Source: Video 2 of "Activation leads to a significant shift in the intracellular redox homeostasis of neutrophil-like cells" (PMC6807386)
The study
The authors made a human myeloid cell line, PLB-985, that stably carries the redox sensor roGFP2 in its cytoplasm. They differentiated it into neutrophil-like cells and measured the sensor during exposure to a chemical stimulant (PMA) or to E. coli.

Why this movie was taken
It is one of eight single-cell movies (Videos 2-9) that accompany a whole-field recording. Differentiated cells were mixed with antibody-opsonised E. coli, about 100 bacteria per cell, and imaged live on a Zeiss LSM 880. The bacteria in this experiment express mCherry. roGFP2 was excited at 405 and 488 nm; a higher 405/488 emission ratio means a more oxidised sensor. An opening card shows the field in green with eight outlined, numbered cells, and a ratio plot for Cell 1 (magenta). The closing card sets ratiometric images of Cell 1 at 0 and 29.94 min side by side. False-colour bar: normalised ratio, about 0.1 (blue) to 1.0 (red). Scale bar 5 µm. Printed time range 0-29.94 min; frame interval not stated.

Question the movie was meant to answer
Does the cytosolic redox state of an individual cell change during co-incubation with bacteria, and if so, when and how fast?

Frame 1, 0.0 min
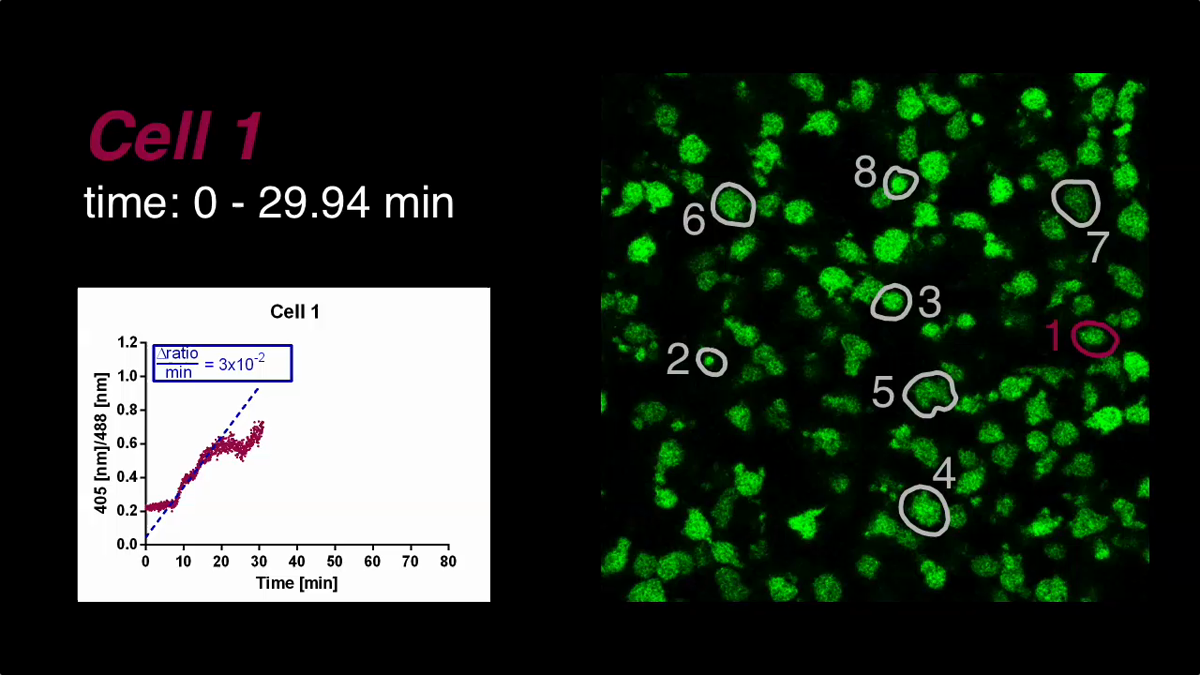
These neutrophil-like PLB-985 cells are phagocytes, and roGFP2 in their cytosol reports whether that compartment stays reduced as they meet bacteria. In neutrophils, antibody on a bacterium engages Fcγ receptors, actin-driven uptake begins, and NADPH oxidase assembles on the phagosome membrane. It passes electrons from cytosolic NADPH to oxygen on the lumenal side, yielding superoxide, then H2O2 and, through myeloperoxidase, HOCl. Some oxidant can reach the cytosol, where glutathione, peroxiredoxins and NADPH-dependent reductases oppose it. roGFP2 forms a disulfide when oxidised, usually in step with glutathione through glutaredoxin, although HOCl can oxidise it directly.

The experiment asks when this balance tips in one cell. The field card shows most cells rounded and carrying sensor at varying brightness, which reports sensor amount and excitation, not redox state; the bacteria are not displayed.

Cell 1 starts with a mostly reduced sensor, its ratio near 0.22. The card already plots its whole course: a slight drift for about 8 min, a sharp climb to roughly 0.6 by 20 min (fitted slope 0.03 per min), a plateau with a small dip, then a rise to about 0.7. The lag probably covers contact and oxidase activation, but this card cannot show either.

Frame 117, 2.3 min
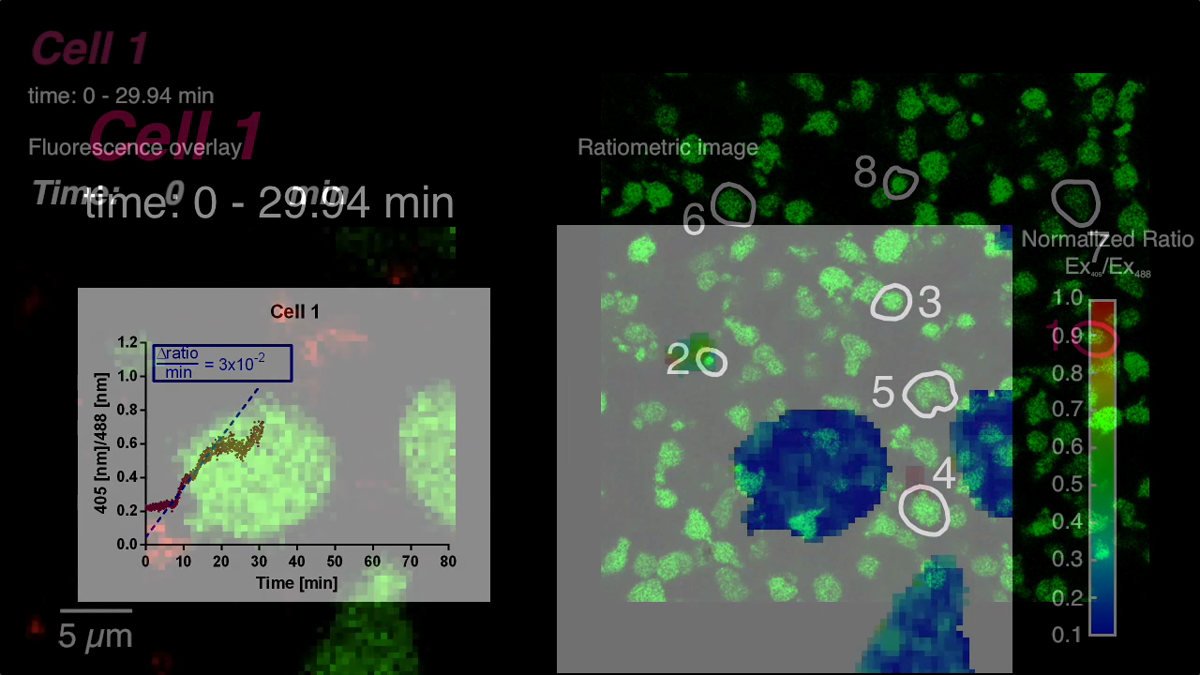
Cell 1 begins the encounter with its cytosol still reduced, although bacteria are already close by. The frame's own clock still reads 0 min, so no biological time has passed. The ratiometric view puts the whole cell near the bottom of the scale, in line with the trace's start near 0.22, so roGFP2 is mostly in its dithiol form. Two neighbours are similarly low, which suggests that glutathione and NADPH-dependent reduction are keeping up in all three. Patchy differences within the cells can't be read yet, because the field card is still fading through them.

The mCherry signal now places E. coli around Cell 1: one cluster lies at or very near its edge and others are a few micrometres away. None is clearly inside the cell, which is rounded, about 11 µm across and without an obvious phagocytic cup. Proximity alone has therefore not oxidised the cytosol. The coming lag probably includes Fcγ receptor engagement, uptake and oxidase assembly, but whether the adjacent cluster is bound remains open.

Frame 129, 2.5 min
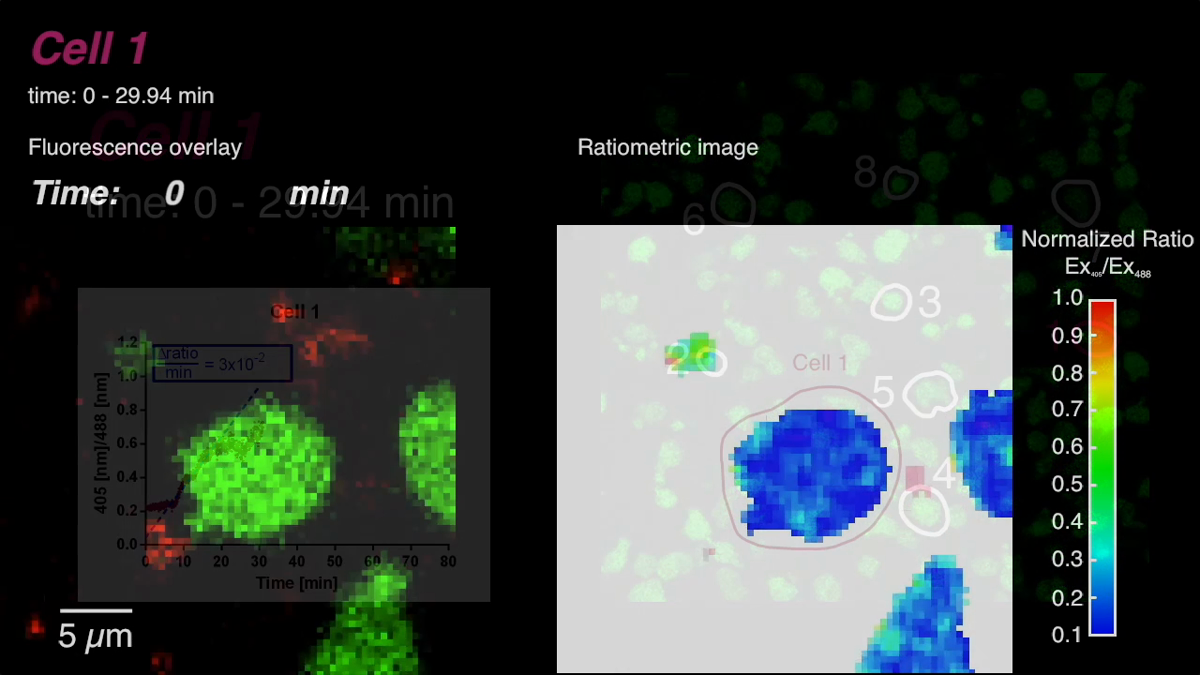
Cell 1 is still at its starting point, with no biological time elapsed (the clock reads 0 min), but its reduced baseline is now clearer. Most of its cytosol reads about 0.1-0.2, so oxidant has not yet outpaced glutathione and NADPH-dependent reduction. The few higher patches at its margin cannot be taken as local oxidation, because the fading card still overlaps them and the signal there is dim.

The cells are less uniform than I said earlier: the neighbour below has many areas near 0.2-0.35, slightly more oxidised than Cell 1, whereas the one beside it is as low. That neighbour may have begun responding sooner or may have weaker reducing capacity. A faint, roughly 3 µm roGFP2-bearing body nearby reads about 0.5-0.9. It could be an oxidised cell fragment or part of a damaged cell, though weak emission makes its ratio unreliable.

The E. coli cluster remains beside Cell 1, with no visible uptake.

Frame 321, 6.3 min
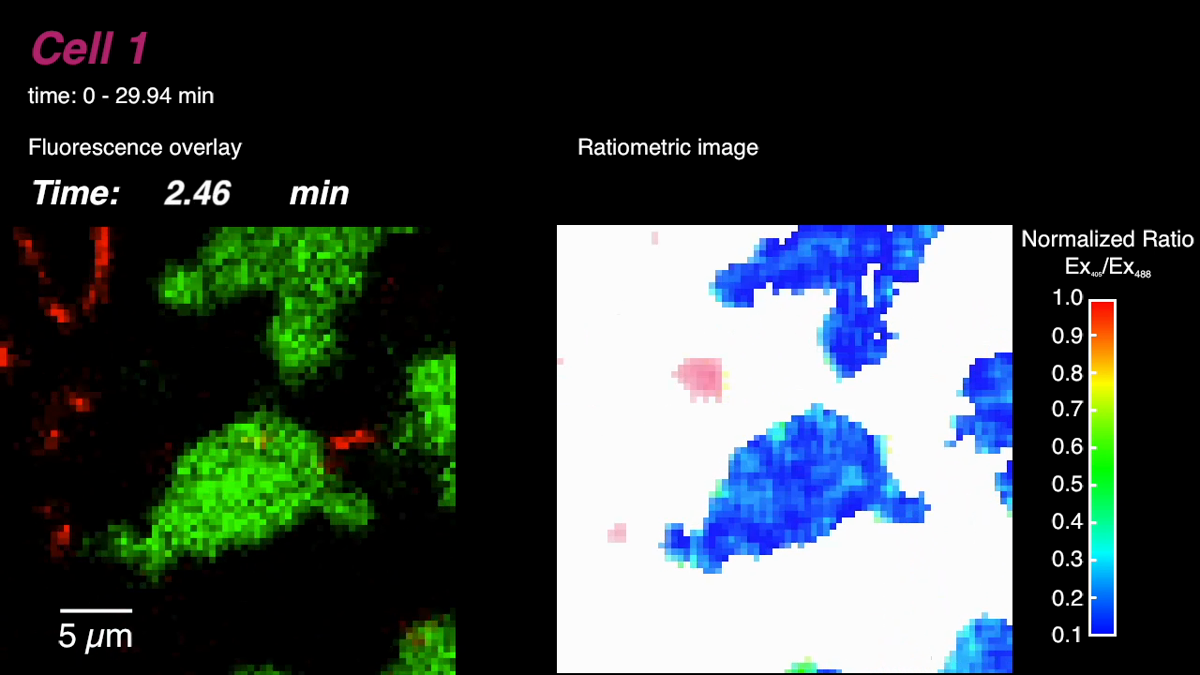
Cell 1 makes its first contacts with bacteria while its cytosol stays mostly reduced. By 0.48 min on the clock it has sent a broad lobe and a thin process toward two E. coli clusters. The process reaches its cluster by 0.66 min, and an mCherry spot stays in its swollen tip until about 1.2 min. The lobe comes up to the other bacteria by 0.84 min and shortens; from about 0.9 min an mCherry spot sits at its base, then just inside the cell edge, and moves with Cell 1 until it dims at 2.46 min. About 1.5 min of shared movement favours a bound or ingested bacterium over one drifting past, but no clear sensor-free phagosome surrounds it. A new arm then extends beside a rod-shaped bacterium. Actin-driven protrusion probably powers these movements, perhaps guided by Fcγ receptor contact.

roGFP2 still averages about 0.16 on the scale, slightly higher only at the spot, where bacterial light may contribute. In other work with this cell line, ingested E. coli were oxidised within seconds of uptake (PMC5839695). If this bacterium was ingested, Cell 1's cytosol was probably well buffered against its phagosome.

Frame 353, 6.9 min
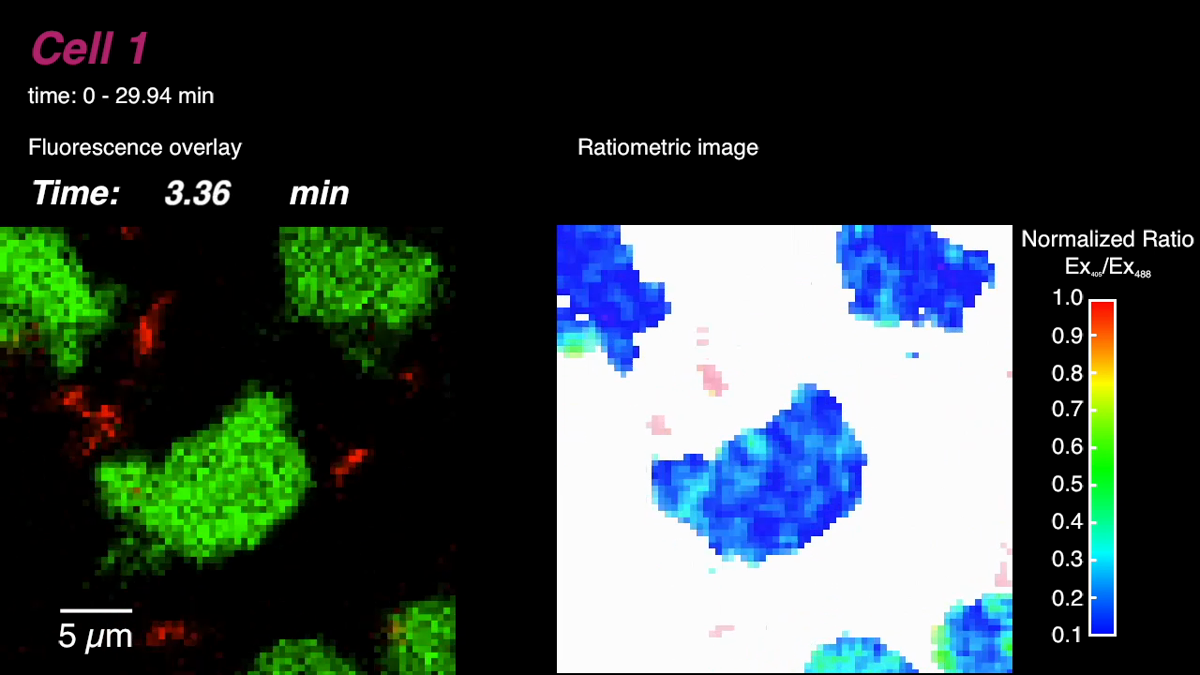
Cell 1 keeps remodelling its surface while its cytosol stays mostly reduced, so fast protrusion has not yet been followed by a clear redox change. The arm beside the rod-shaped bacterium retracts by 2.73 min. A new lobe then extends about 4 µm from the side facing a neighbouring cell by 3.09 min and largely merges back into the body by 3.36 min. Such turnover within seconds suggests actin-driven probing.

On the opposite flank, a process thickens into a lobe. An E. coli signal sits in the notch between lobe and body at 2.91 min, and a fainter spot overlaps the lobe's base later. This could be a phagocytic cup, but the spots may not be the same bacterium. The spot that had travelled with Cell 1 fades to near background by about 2.7 min; defocus or detachment is as plausible as mCherry loss in a phagosome.

roGFP2 remains near 0.1-0.3, with slightly higher patches in the flank lobe. The cell below reads about 0.2-0.3, slightly above Cell 1, which supports the idea that cells respond at different times or differ in reducing capacity.

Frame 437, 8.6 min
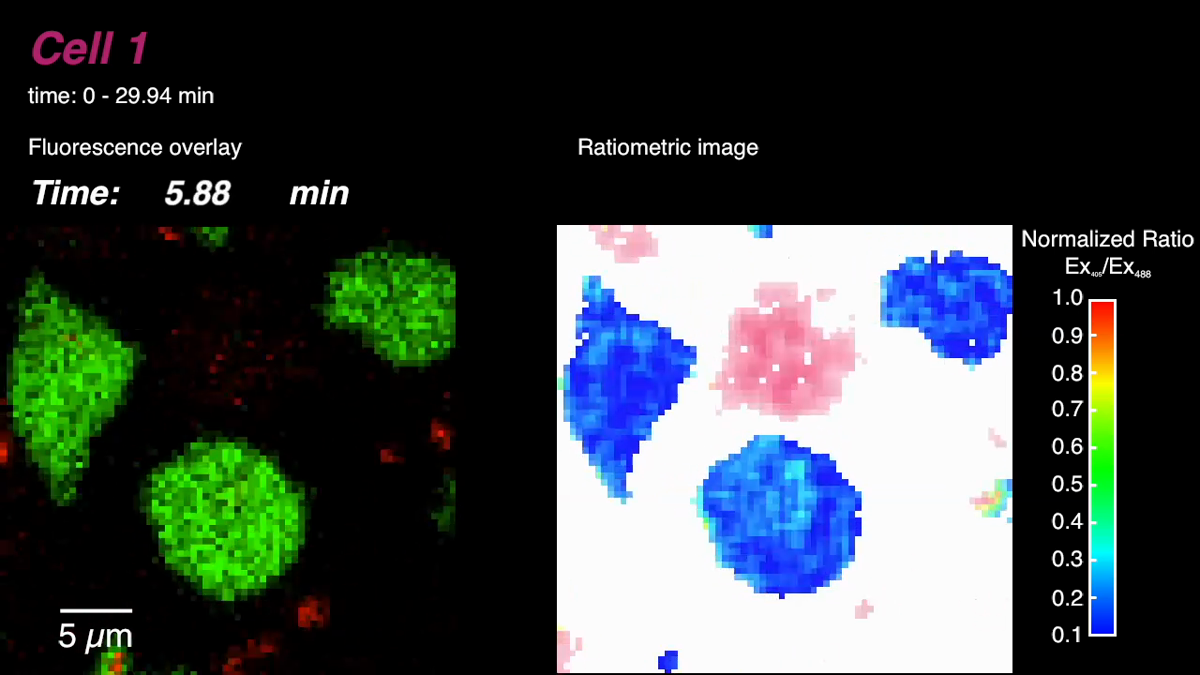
Cell 1 goes through a burst of multidirectional protrusion and then withdraws it, and its cytosol stays reduced throughout. By 4.62 min on the clock it has arms on several sides. These shorten from about 5 min, and between 5.52 and 5.88 min the cell becomes a smooth disc about 11 µm across. Probably actin protrusion gives way to cortical contraction, perhaps with weakened adhesion.

An E. coli signal sits in the cleft between flank lobe and body at 5.07 min and is gone from there by 5.52 min as the lobe shrinks. The lobe could have drawn it in, but detachment or defocus fits equally, and no clear phagosome is visible in the rounded cell.

roGFP2 still reads about 0.1-0.3. One slightly higher central patch is within earlier variation, so large shape changes alone do not oxidise the cytosol. The diffuse, cell-sized mCherry-channel body beside it lacks detectable roGFP2; it may be an autofluorescent cell without sensor or a leaky, dying one.

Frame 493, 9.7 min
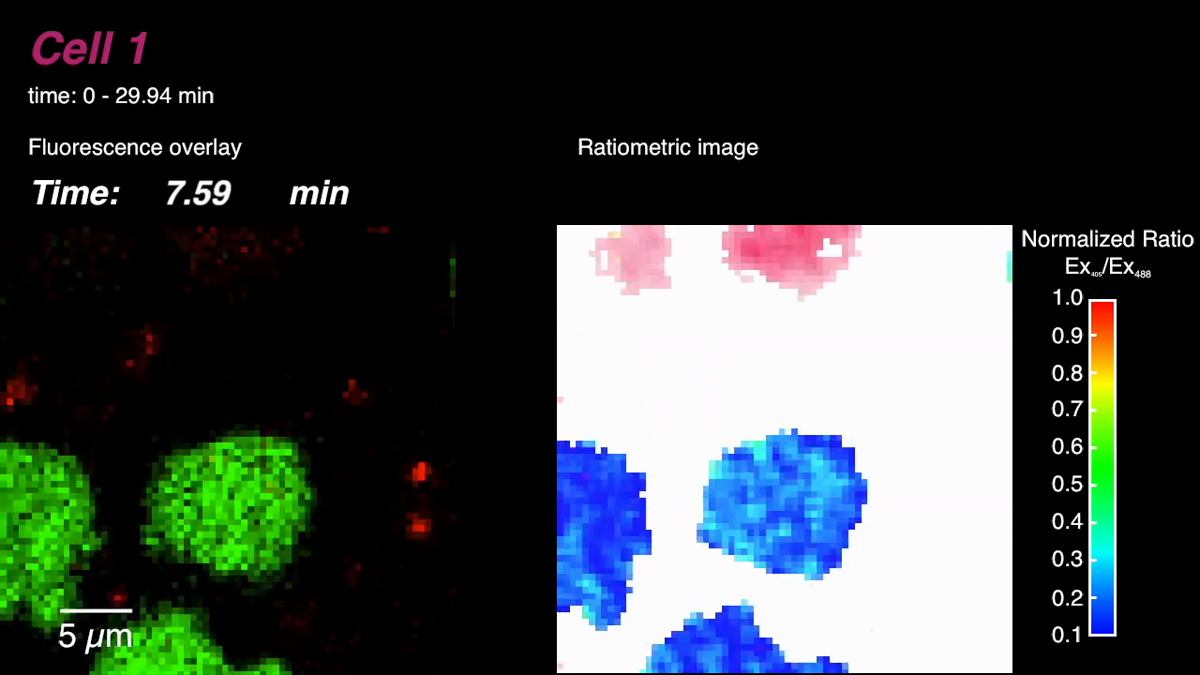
Cell 1 resumes protrusion in place, and its cytosol begins to oxidise. The smooth disc was only a pause: from 6.15 min on the clock the cell becomes angular and puts out short, changing points, probably through renewed actin protrusion. It shifts by only about 1-2 µm. The large diffuse mCherry-channel body beside it moves about 6 µm away by 7 min, while a second such body stays nearly where it was, so the separation reflects movement of that body and not crawling by Cell 1. A body that shifts like this without detectable roGFP2 could be a loose dying cell or a sensor-negative one.

Bacteria lie near Cell 1's edge at 6.15 min, without visible capture. From 7.05 min, mCherry spots overlap the cell just inside its margin, then dim by 7.59 min. They are new uptake candidates, but bacteria above or below would look the same.

roGFP2 stays near 0.16 until about 7.2 min and then climbs to about 0.20 by 7.59 min, beyond its earlier variation, while adjacent cells stay near 0.14. Oxidant production is therefore probably starting to outpace Cell 1's reductases.

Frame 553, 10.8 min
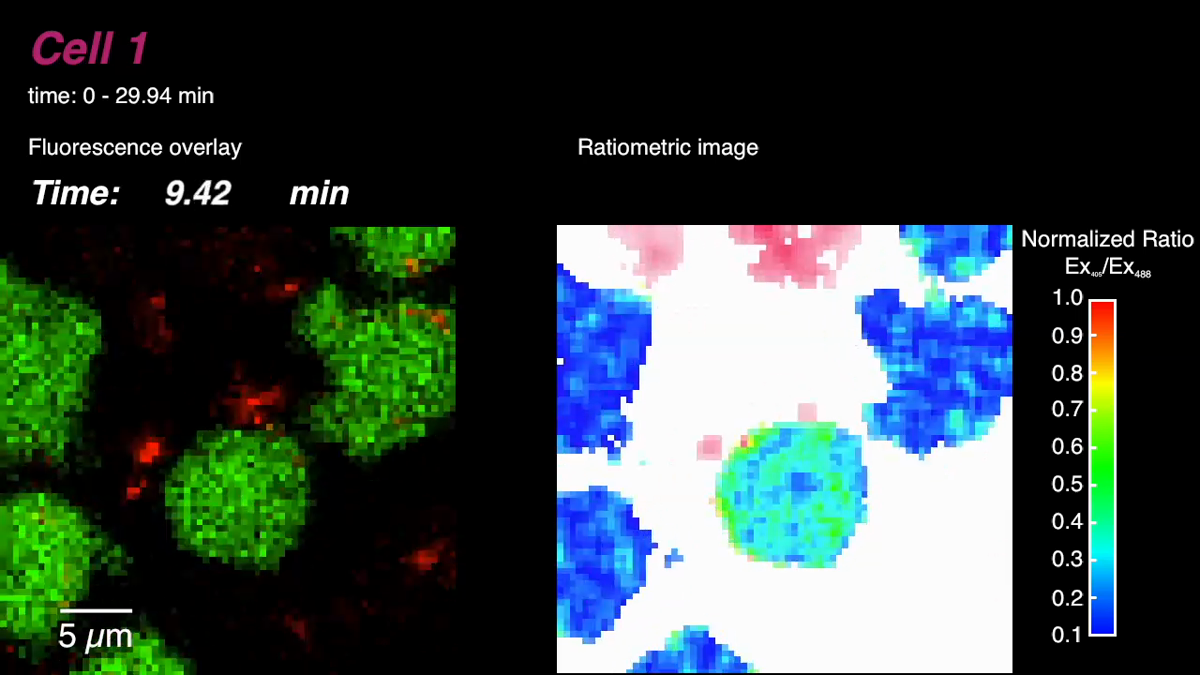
Cell 1's cytosol is now in sustained oxidation, and the rise that began near 7.3 min on the clock runs on without a break. Its median roGFP2 ratio climbs from about 0.20 at 7.6 min to 0.26 at 8.4 min and 0.33 by 9.4 min, roughly 0.08 per minute. Sensor emission falls by about a fifth over this period while its neighbours dim little, as expected if oxidation is lowering the 488-excited signal. Neighbours stay near 0.14-0.2 despite nearby bacteria, so a bath-wide oxidant or imaging light alone is unlikely; the trigger is probably within or at Cell 1. Oxidant supply, plausibly from NADPH oxidase, may be outrunning its reductases.

The cell extends a lobe by 7.77 min, retracts it and is round by about 8.4 min, after oxidation has begun. Earlier rounding at 5.88 min brought no such rise, so shape alone does not explain it.

An mCherry spot overlaps the cell's edge from 7.77 to about 8.4 min and then fades, so uptake is possible but unproven, and this spot appears after the onset. The edge facing bacteria reads about 0.5-0.8, perhaps a local oxidant source, but dim edge pixels are unreliable.

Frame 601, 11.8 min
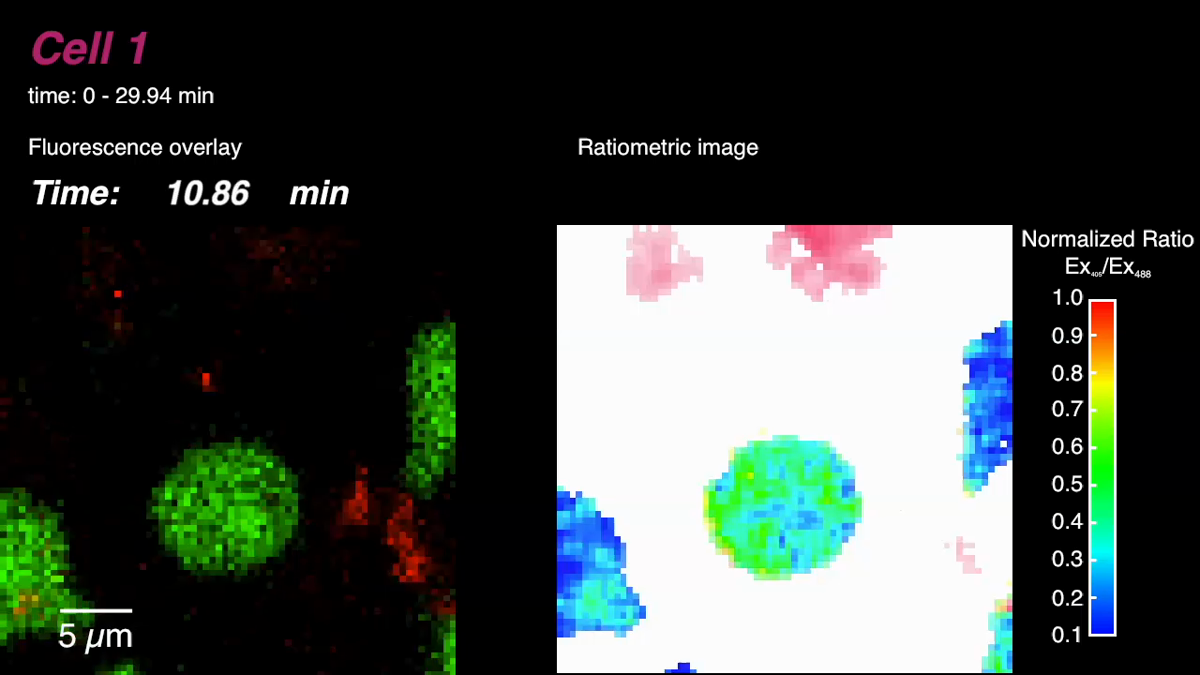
Cell 1's cytosol finishes its first rapid rise and nearly levels off, while the cell itself becomes quiet. roGFP2 climbs from about 0.33 to 0.37 by 10 min on the clock and then stays near 0.37-0.38 to the end of the interval, matching a shoulder in the plotted trace. Oxidant supply and reduction are thus close to balance for now. The ratio is raised over most of the cell, so oxidant or oxidised glutathione has probably spread through the cytosol.

Cell 1 stays round to slightly oval, without lobes, covers only about 70 µm² and moves about 1 µm. Its neighbours keep crawling and reshaping at about 0.1-0.2. Loss of motility thus accompanies oxidation here, but oxidation might impair actin dynamics, or one activation programme might drive both.

An E. coli cluster, probably the same one, passes around Cell 1's margin without visible capture. The higher-ratio edge stays on the opposite side, weakening my idea of a local source at the bacteria-facing edge. Nor does overlapping mCherry suffice: the mostly reduced lower neighbour has such spots too. Cell 1's oxidant source may be phagosomes outside the focal plane, but none is visible.

